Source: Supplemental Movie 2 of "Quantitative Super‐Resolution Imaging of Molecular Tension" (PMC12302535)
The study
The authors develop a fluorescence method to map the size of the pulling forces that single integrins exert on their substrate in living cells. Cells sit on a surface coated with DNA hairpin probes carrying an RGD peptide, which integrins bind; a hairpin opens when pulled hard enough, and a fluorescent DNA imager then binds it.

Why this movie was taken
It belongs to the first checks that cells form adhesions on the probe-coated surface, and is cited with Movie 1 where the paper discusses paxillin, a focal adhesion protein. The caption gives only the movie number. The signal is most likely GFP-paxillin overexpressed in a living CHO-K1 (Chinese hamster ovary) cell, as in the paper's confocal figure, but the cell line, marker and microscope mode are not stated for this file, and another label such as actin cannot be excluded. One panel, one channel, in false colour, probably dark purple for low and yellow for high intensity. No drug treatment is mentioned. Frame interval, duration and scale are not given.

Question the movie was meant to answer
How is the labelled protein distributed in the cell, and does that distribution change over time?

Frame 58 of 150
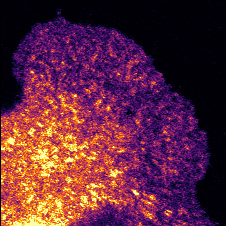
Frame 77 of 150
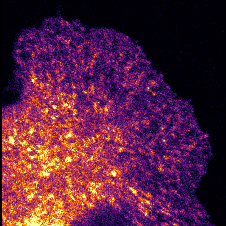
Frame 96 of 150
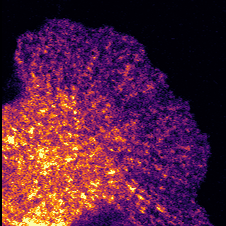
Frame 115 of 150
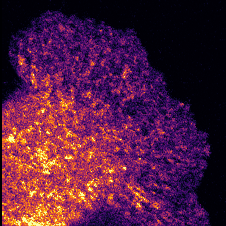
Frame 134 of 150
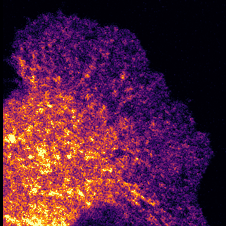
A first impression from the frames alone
The outer flank adhesion seems to start as a thin rim along the paused edge, then condenses into a streak. Seen: from about frame 77 to 98 a narrow line of label follows the paused flank margin, with a darker pocket just behind it. By about 103 the line has shortened and brightened into a compact streak at the edge, and by 111 to 120 the margin has moved beyond it. Earlier notes recorded label gathering at the edge but not the continuous rim or the dark pocket. Established: nascent adhesions usually appear as separate dots that elongate along the pull. Inference: here a marginal band, perhaps an edge actin bundle with paxillin along it, may template the adhesion. A folded or ruffled edge that is simply thicker would look similar.

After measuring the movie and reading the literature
Adhesion grows in place beside a passing rim
While one side of a spreading cell paused, a faint bright rim of label appeared along its edge, but the adhesion grew in place from a spot at the lower end of that rim, and a neighbouring adhesion grew without any such rim.

This is one event in one cell, with no membrane or actin marker, so what the rim is made of cannot be tested. The cell is very likely a CHO cell with GFP-paxillin, imaged by confocal every 10 s; Fig 2a appears to show it.

The rim is real. While one flank of the upper lobe pauses and slightly retracts (1352 to 1291 px), profiles inward from the margin gain a peak 3-5 pixels inside the edge (76-83) above a trough of 45-50. Rim/pocket contrast rises from 0.95 to 1.50 by frames 91-95 and is gone by 106; other margins stay near flat. In single frames it is patchy, and rim-like contrast occurs elsewhere too. The 'dark pocket' is close to ordinary lamella.

The condensing story is not supported. The streak's spot is the local maximum from frames 72-77 and brightens from 83 to 169 while staying within 2-3 pixels. The upper rim stays faint and fades where it is. By brightness, the spot reaches half-rise 8 frames before the upper rim (interval 3-12). By rim-minus-pocket contrast, however, the middle rim starts as early as the spot or earlier. So spot and lower rim begin about together, and I do not claim a clear order. The neighbouring inner streak also grew in place, with no rim in its rows: in-place growth in 2 of 2 flank streaks, a rim in 1 of 2.

The nature of the rim is open. The brightfield image shows a phase-bright edge at this flank, and its hand-picked outline best fits frames 64-77, which favours a thick or folded edge full of soluble label. Out-of-focus haze appears below the rim over the same minutes, but directly outside the rim there is none, which counts against lifted membrane there. Thickness (0.45) and real recruitment along the stalled edge (0.4) are nearly even.

Movie 1, apparently the tension channel of the same cell, aligns within about 1 pixel and shows no rim. Tension at the streak rises after paxillin (half-rises about 14 frames apart), but imager binding is slow and tension also rises nearby, so no biological delay is claimed.

The paper uses these movies for paxillin puncta and retrograde movement; no passage read mentions the rim, and Fig 3 shows other cells. PMC2535565 already describes adhesions forming near an advancing or withdrawing edge, with ruffling and regrowth. What is left is a small descriptive detail. Decisive test: paxillin with membrane and actin markers in TIRF.

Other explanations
1. Real paxillin recruitment along the stalled edge (blurred small adhesions or a band), only the lower part maturing; about 0.4, may coexist with thickness. For: no haze outside the rim rows; contrast onset of rows 48-60 as early as the spot; a transient second spot near y 56, frames 102-106. Against: phase-bright edge here; little tension there at that time (43-45), though weak or new adhesions may be undetected.

2. Edge actin band templates the streak and condenses (first reader); about 0.1. For: rim and streak share a place, near-simultaneous onset by contrast. Against: fixed spot, upper rim fades in place, inner streak had no rim. Actin is not labelled, so not excluded.

3. Noise or display artefact; below 0.05. Against: up to 6.4 SE, other margins near flat. Rim-like contrast does occur elsewhere (46-70 degrees, frames 96-100, a run of 7 sectors, longer than the flank run of 4), so the rim is not unique.

4. Focus change; below 0.05. Other margins stay near flat.

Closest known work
Nearest: PMC2535565 (opened by passages; YFP-paxillin, REF-52). Same: adhesions form near the edge, material accumulates and the edge ruffles at the new site, sometimes withdrawing, then regrows past it; new adhesions formed in both advance and temporary retraction. Left as new: only the description of one graded, transient rim beside one growing adhesion.

PMC4167701 (opened by passages; beta3-integrin, REF52). Same: adhesions mature where the lamellipodium pauses or cycles. Differs: filopodia shaft adhesions.

PMC8009661 (opened; includes CHO-K1). Same: paxillin comes before traction onset, by about 4 s. Differs: seconds, traction microscopy, no rim.

PMC5651867 (not opened; abstract only): adhesion proteins accumulate at the edge and myosin X clusters there by lateral movement. Lateral movement is not seen here.

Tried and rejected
- Noise as the rim: rejected.
- Rim as unique: rejected, rim-like contrast elsewhere.
- Rim as a needed step: rejected for 1 of 2 flank streaks.
- Dark pocket as depletion: mostly rejected.
- Condensing by sliding: no track by eye; maximum fixed.
- 'Spot clearly first': narrowed after contrast-based onsets disagreed.
- Haze as direct support for a lifted rim: narrowed; absent outside the rim rows.
- Gross channel misregistration: best shift about 1 px.
- Biological paxillin-to-tension lag: not separable from imager kinetics.

